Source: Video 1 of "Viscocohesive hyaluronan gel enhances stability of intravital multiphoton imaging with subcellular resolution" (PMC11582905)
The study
The authors compare two immersion media, water and a surgical hyaluronan gel, placed between the objective lens and the tissue for two-photon imaging in living mice. They assess image quality in brain and eye preparations.

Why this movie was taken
It is the water-immersion recording of a time-lapse pair in the eye; a companion movie uses the gel. The mouse is an anaesthetised CX3CR1-eGFP/+ animal, in which retinal microglia express EGFP (green). A round 5 mm coverslip was placed on the eye, with water between it and a 25x, 1.1 NA water-immersion objective. The water was not replenished in this experiment. Focus was about 120 µm beneath the eye surface. Stacks 30 µm deep (2 µm steps) were taken every 15 s, with laser power and detector gain kept constant; the frames are probably projections of these stacks. Single panel; the printed clock (mm:ss) runs from 00:00 to 24:15 in the usable frames. Scale bar 25 µm.

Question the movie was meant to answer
Does the image of the microglia, including signal relative to background, change over the session with water immersion, and if so, when and how?

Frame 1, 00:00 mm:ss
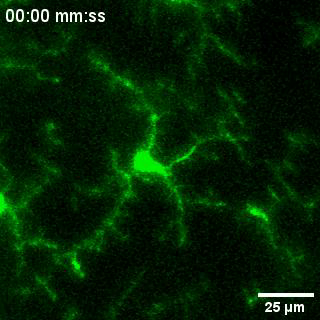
Retinal microglia, the resident immune cells of the retina, are being filmed in a living eye, and at the start they look like a ramified, surveying population. One cell lies centrally, with a compact soma about 15 µm long and four or five thin primary processes that branch and reach roughly 30–50 µm from it. A second soma sits at the field's edge some 60 µm away, and isolated process segments probably belong to cells partly outside the imaged depth. This spacing fits the tiled territories known from other work, where microglia keep their somata in place while extending and retracting processes over minutes, and contract or redirect them toward injury.

EGFP expressed from the Cx3cr1 locus fills the cytoplasm, so the thick soma is brightest and fine tips are faintest. The soma is neither rounded nor amoeboid, and processes point in several directions, so nothing here suggests strong activation or a local lesion.

The experiment asks whether this view lasts as the unreplenished water ages. Fine branches now stand out from a dark background. Lost water coupling should dim somata and processes together across all cells, whereas true retraction would shorten individual arbors while somata stay bright.

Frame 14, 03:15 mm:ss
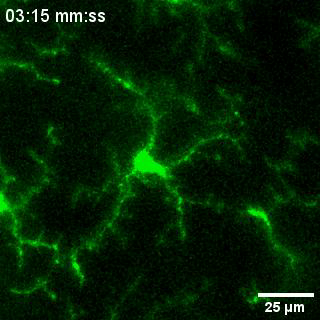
The retinal microglia keep surveying: somata and main processes stay put, and no process clearly grows or withdraws by more than a few micrometres. The central cell holds its position, shape and arbor, including the thin twig beside its lower process, which varies in clarity but persists.

Two apparent gains are better read as a small depth shift. A short branch, about 8–10 µm long, lights up in place between the central cell's upper and right-hand arbors from about 01:00–01:30, and the thick segment to the right brightens over the same minute and reads as one strand. The curved side arm below the edge cell, about 15 µm long, is already traceable by 00:15–00:45. Growth would have to exceed 20 µm per minute, far above surveillance speeds, whereas a slow axial drift brings whole branches into the imaged depth at once. The short branch is fainter again by 03:15, probably for the same reason.

A slight lengthening of the side twig on the lower-left process, from about 9–10 to 12 µm, is a better candidate for real, actin-driven extension. Changes share no common target, so there is no sign of an injury response. Branch signal is steady, which argues against coupling loss so far, although the saturated soma could hide a small decline.

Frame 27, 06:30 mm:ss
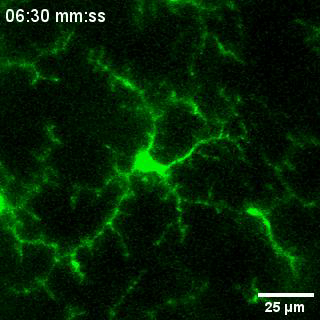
The retinal microglia remain ramified and surveying, and now show clear growth and withdrawal of fine branches from anchored somata. The edge cell withdraws its downward twig from about 13 µm at 05:00 to 7–8 µm by 06:15–06:30, while the side twig on the central cell's lower-left process extends from about 12 to 16 µm, mostly between 04:45 and 05:15. A neighbouring cell at upper left puts out a spur of about 5 µm by 06:15–06:30. The blunt end of the central cell's upper process begins to fork into two short prongs from about 04:15–06:15.

Opposite changes in different branches at the same time fit local actin assembly and disassembly rather than a field-wide depth shift, and the lack of a common target argues against an injury response.

The right-hand process looks thicker at 06:30, but it was also crisp at 03:45 and weak at 04:15, when the short branch above it was clear; small focal or motion shifts are likelier there. That branch's recurrence means its fading at 03:15 should not be counted as retraction. The view is grainy around 05:00–05:30, but branch signal does not drop, so this is noise rather than coupling loss.

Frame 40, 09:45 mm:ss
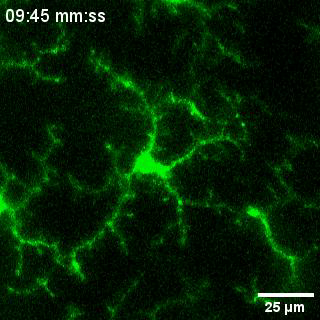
The retinal microglia keep surveying from anchored somata, and the clearest remodelling is in the neighbours' branches. The edge cell sends its downward twig out again along the path it had withdrawn from, from about 8 µm at 06:30 to 14–15 µm by 08:15–08:45. At about 3 µm per minute this fits actin-driven extension, and it returns the twig to its original length, as expected of repeated sampling. A knob about 3 µm long appears below the same cell's main branch by 08:45 and persists. At upper left, the neighbour's short spur has largely withdrawn by about 07:45, while another, bulb-tipped spur appears on its upper arm around 07:00–07:45; its lower arm keeps its length as the tip swells.

The central cell keeps its primary processes and the lower-left side twig, whose extension has lasted over four minutes. Fine lateral projections on its upper process show around 08:45–09:15 but are hard to follow by 09:45, so they may be brief filopodia or simply lost in noise.

The view is grainy at 08:00 and somewhat at 09:45 without a fall in branch signal. At 09:45 the right-hand process is weaker while the short branch above it brightens; that mismatch favours motion or focus over coupling loss.

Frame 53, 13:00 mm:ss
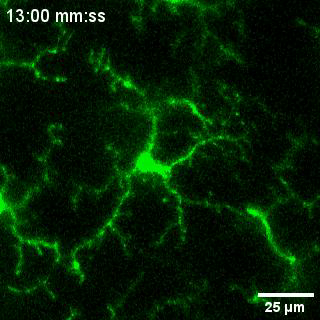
The retinal microglia are still surveying from fixed somata, and the central cell remodels most clearly at the far end of its upper process. That end was already forked before 09:45; by 11:45–13:00 its prongs sharpen into several thin fingers roughly 5–8 µm long. Their persistence favours real, probably actin-rich protrusions that let a process tip sample more of the surrounding tissue, though part of the gain in clarity may be focus. The long-standing side twig on the lower process also shows more clearly at 12:00–13:00. The edge cell's regrown twig keeps its length of about 15 µm.

The edge cell's branch and the central cell's lower-left process come closest around 11:15–12:15, when a faint strand bridges them in projection; by 13:00 the strand has thinned. This may be a brief contact between neighbours, or two processes crossing at different depths.

A thin, long-lived strand runs from the central cell's lower process toward the thick segment on its right; that segment may belong to this cell, or the two may simply overlap in projection.

The short upper branch nearly disappears at 12:00 while the right-hand process is bright, then returns by 13:00, which suggests focus or motion rather than retraction. Branch signal at 13:00 is about what it was at 09:45, so sustained coupling loss is not yet evident.

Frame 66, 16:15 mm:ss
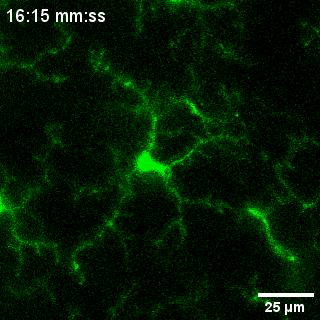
The microglia keep their ramified layout and some still grow, but EGFP signal now weakens in several cells at once, which does not look biological. From about 13:30 branch signal falls with only frame-to-frame wobble, to roughly a quarter below its 13:00 level by 16:15. The loss is uneven: the central cell's lower-left process dims by about 40%, the edge cell's and other neighbours' arms by a third or more, and the thick right-hand segment by only about 15%. Branches can still be traced along their old paths, so shared retraction is unlikely. Failing water coupling is plausible, but the unevenness suggests that focal drift or a field-dependent loss also contributes. The soma dims least, probably because saturation hides its loss.

A brief depth shift comes first. At 13:30–14:00 a bright body about 6–7 µm across shows on the line of the central cell's upper process and the short upper branch joins it; by 14:30 the body and the branch's inner half have faded together. A structure at another depth entering the stack explains this better than growth and retraction.

Surveillance continues: the side twig on the lower-left process lengthens from about 16 to 20 µm while signal falls, the fingers persist, blurred by 16:15, and the lower process keeps its arched twig.

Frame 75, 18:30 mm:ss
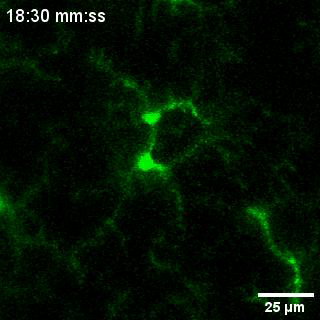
The microglia probably have not rearranged; instead, their signal keeps fading and the imaged depth then shifts abruptly. After a slight rise at 16:30, branch signal declines again in every cell, to about two-thirds of its starting level by 18:00 and less by 18:30. Fine arbors can still be followed until 18:00, so the dimming seen by 16:15 was the beginning of a continuing loss rather than a passing spell.

Between 18:15 and 18:30 a bright body about 6–8 µm across appears on the line of the central cell's upper process, some 20 µm from its soma, too fast for a soma to migrate or a swelling of that size to grow. It lies where a similar body showed briefly at 13:30–14:00, so it was probably there all along at another depth. The short upper branch joins it, and the right-hand segment suddenly continues about 20 µm further, while the central cell's other processes and the neighbours' arbors fade.

The body may be a second microglial soma, and the short branch probably belongs to it. Retinal microglia are known to occupy several retinal layers (PMC3026789), so cells can overlap in projection. Strong signal from these structures means that coupling is not uniformly lost; eye movement or changing water could have moved the focus while coupling also weakened.

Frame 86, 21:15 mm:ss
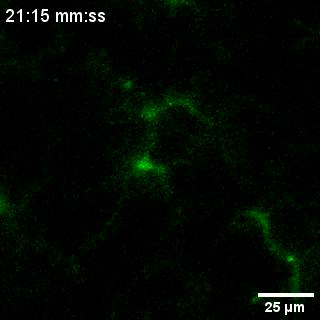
The microglia themselves probably change little, but their EGFP signal keeps falling in all visible cells, the pattern expected if light is no longer coupled well to the tissue. Branch signal, already down to about half its starting level at 19:30, falls to about a quarter by 21:15; the central soma loses its saturated brightness, the thick right-hand segment and edge cell dim with it, and most fine branches sink into noise. Remnants follow their earlier paths and no soma rounds up, so coordinated retraction or activation is unlikely. Halving in under two minutes is too fast for EGFP turnover, and constant laser power and earlier stable minutes argue against simple bleaching.

The jump in depth was largely reversible. At 18:45–19:00 the central soma fell to under a third of its starting signal while the extra body stayed bright. At 19:00 the body, short branch and right-hand segment were displaced together by about 3–8 µm while the blurred central soma moved only about 1 µm, as expected if they lie at another depth and the eye moved during the stack. By 19:30 the central soma had recovered to about two-thirds, with its main processes traceable, and the body had gone; finer arbors did not recover fully. A faint swelling in its place at 21:15 suggests that focus may be shifting again, adding to the loss.

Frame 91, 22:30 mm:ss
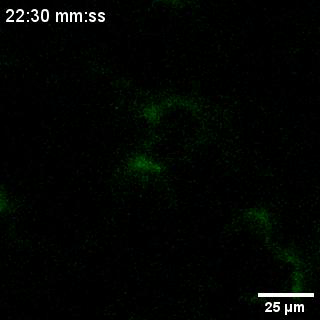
The microglia probably keep their positions and arbors, but the light path to them is failing, so their EGFP signal keeps falling in every cell. From 21:15 to 22:30 branch signal drops by about two-thirds, from about a quarter to a tenth of its starting level, without recovery: the central soma, the swelling on its upper process, the arched branch, the right-hand segment and the edge cell all dim. The faint lower-left process sinks into noise by about 21:45, and the bright spot on the right-hand segment weakens by 22:30. The surviving parts stay in place, with no rounding or shared retraction to suggest activation.

During the earlier displacement the extra body brightened as the soma faded; now both fade together, so a depth shift alone is unlikely. The fall also speeds up, from about a tenth to nearly a fifth per 15 s, continuing the loss that began after 13:30. Thinning water or air under the objective would fit: two-photon excitation depends on the square of intensity, so a modest loss of focus quality costs much signal. Drying or clouding of the tissue surface remains possible. Surveillance can no longer be judged.

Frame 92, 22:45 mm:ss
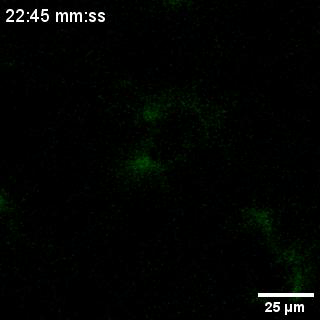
The microglia are probably unchanged, but the light reaching and returning from them keeps failing, since EGFP signal drops by about a fifth in this single 15 s interval. The central soma, the right-hand segment, the swelling on the upper process and the edge cell all dim in place. This is close to the preceding rate rather than a new, separate event. Even the fastest twigs measured earlier moved only a few micrometres per minute, so retraction could not do this.

Definition is lost along with brightness in the arched branch, whose peak falls by nearly half as it spreads into a diffuse band; the soma keeps much the same profile and mainly dims. Simple photobleaching would dim cells without blurring them, so a degraded excitation focus fits better, probably from a thinning or broken water layer. Tissue-surface clouding or defocus could contribute, and so could noise in so weak an image.

The background does not brighten, so the cells fade because signal is lost, not because haze rises. Fine branches missing here should not be read as retracted.

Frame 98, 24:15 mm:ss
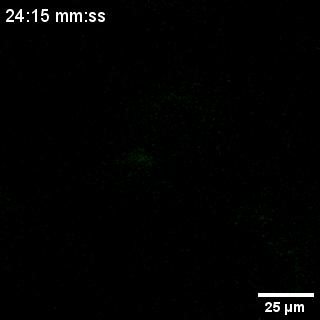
The microglia have probably not changed, but the light path to them has now almost completely failed: EGFP signal falls through this interval without sustained recovery, to about 2% of its starting level at 24:15, when even the central soma is barely visible. Its surviving core stays within a few micrometres of its earlier position, and the arched branch and right-hand segment leave traces along their old paths, so neither mass retraction nor migration explains the loss.

The fading is uneven. The swelling on the upper process disappears by 24:00 while the soma persists, with a slight rebound at 23:45, and the edge cell briefly recovers around 23:45–24:00 before fading. Some focal drift, or a patchy water layer, probably adds to the coupling loss.

Microglial signal was therefore steady until about 13:30, declined unevenly to about half by 19:30 with one reversible depth shift on the way, then fell almost to nothing over the next five minutes. Background signal fell too. Drying of the unreplenished water is a good explanation, but changes in the tissue surface or in the eye are not excluded; adding water back would test this. Microglial surveillance and health cannot be judged from these last minutes.

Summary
Retinal microglia survey the tissue from anchored somata by remodelling fine processes, a motion that other work attributes largely to local actin assembly. Cytoplasmic EGFP showed ramified cells whose somata and main processes held their positions. Small changes differed from branch to branch: the edge cell's downward twig withdrew from about 13 to 7–8 µm around 05:00–06:30 and regrew to 14–15 µm by 08:15–08:45; the side twig on the central cell's lower-left process lengthened from about 12 to 16 µm by 05:45 and to about 20 µm by 16:15; and the central cell's upper process forked from about 06:15 and carried several distinct fingers by 12:00. With no rounding or common target, nothing suggested activation or injury.

Signal was steady until about 13:30, apart from grainy single frames and small focal shifts. It then fell in all cells, unevenly and with only brief pauses. A body from another depth showed at 13:30–14:00 and again at 18:30–19:00, when the central soma faded; this second shift had largely reversed by 19:30. The fall then steepened, until the central soma was barely detectable at 24:15. Remnants along their former paths indicate that the light path failed, not that the cells retracted. After about 21:00, surveillance cannot be judged.

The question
Yes, the image changed. The movie answers when and how clearly, but why only partly. Branch signal above background was within about 10% of its starting level until 13:30–14:30, about 80% at 16:15, two-thirds at 18:00, half at 19:00–19:30, a quarter at 21:15, a tenth at 22:30 and about 2% at 24:15. Thin branches in some cells dimmed from about 14:00, while the thick segment held until 17:30 and the soma, masked by saturation, until 16:45. The displayed background fell as well, so there is no sign of rising haze; cells were lost because signal sank toward the noise and display floor. Clipping prevents an exact signal-to-background ratio at the end.

Loss of unreplenished water fits, but the uneven timing and the intruding body show that focal drift contributed, and tissue-surface clouding is possible. In the companion gel recording, of a different field, signal held until about 21 minutes, halved at about 37 and was nearly gone by 60. Fading therefore came later and more slowly with gel but was not abolished, so either the gel also failed or something in the eye changes in both preparations. One recording of each cannot separate these; replenishing the medium at the end would.

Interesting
1. The central cell's upper process forked and sharpened into fingers about 5–8 µm long, still visible at 17:30. This could be local filopodial sampling. Confidence is moderate, because focus also varied. Other work finds that baseline surveillance in brain microglia depends on the potassium channel THIK-1, while blocking P2Y12 receptors does not affect it (PMC5783715); imaging full stacks with an actin reporter under each block would test whether these fingers follow the same rule.

2. The edge cell withdrew a twig and regrew it along the same path to the same length within about four minutes, while another cell's twig lengthened. This could mean that a stable path, such as a neurite or matrix track, is sampled repeatedly. Confidence is high for the movement and low for the cause. Two-colour imaging with labelled neurons would test it.

3. The edge cell's branch and the central cell's lower-left process were joined by a faint strand around 11:15–12:15, then stood about 6–7 µm apart at 16:15. This could be brief contact followed by avoidance that maintains territories. Confidence is low: projection hides depth and the signal was falling. Labelling neighbours in two colours, or ablating one cell, would test it.

4. The body seen at 13:30–14:00 and 18:30–19:00 may be a second microglial soma overlapping the central cell in projection, as if microglial layers tile separately. Confidence is good that it lies at another depth, because at 19:00 it and its branch were displaced while the central soma stayed, but lower that it is a soma. The unprojected stacks and a nuclear label would decide.

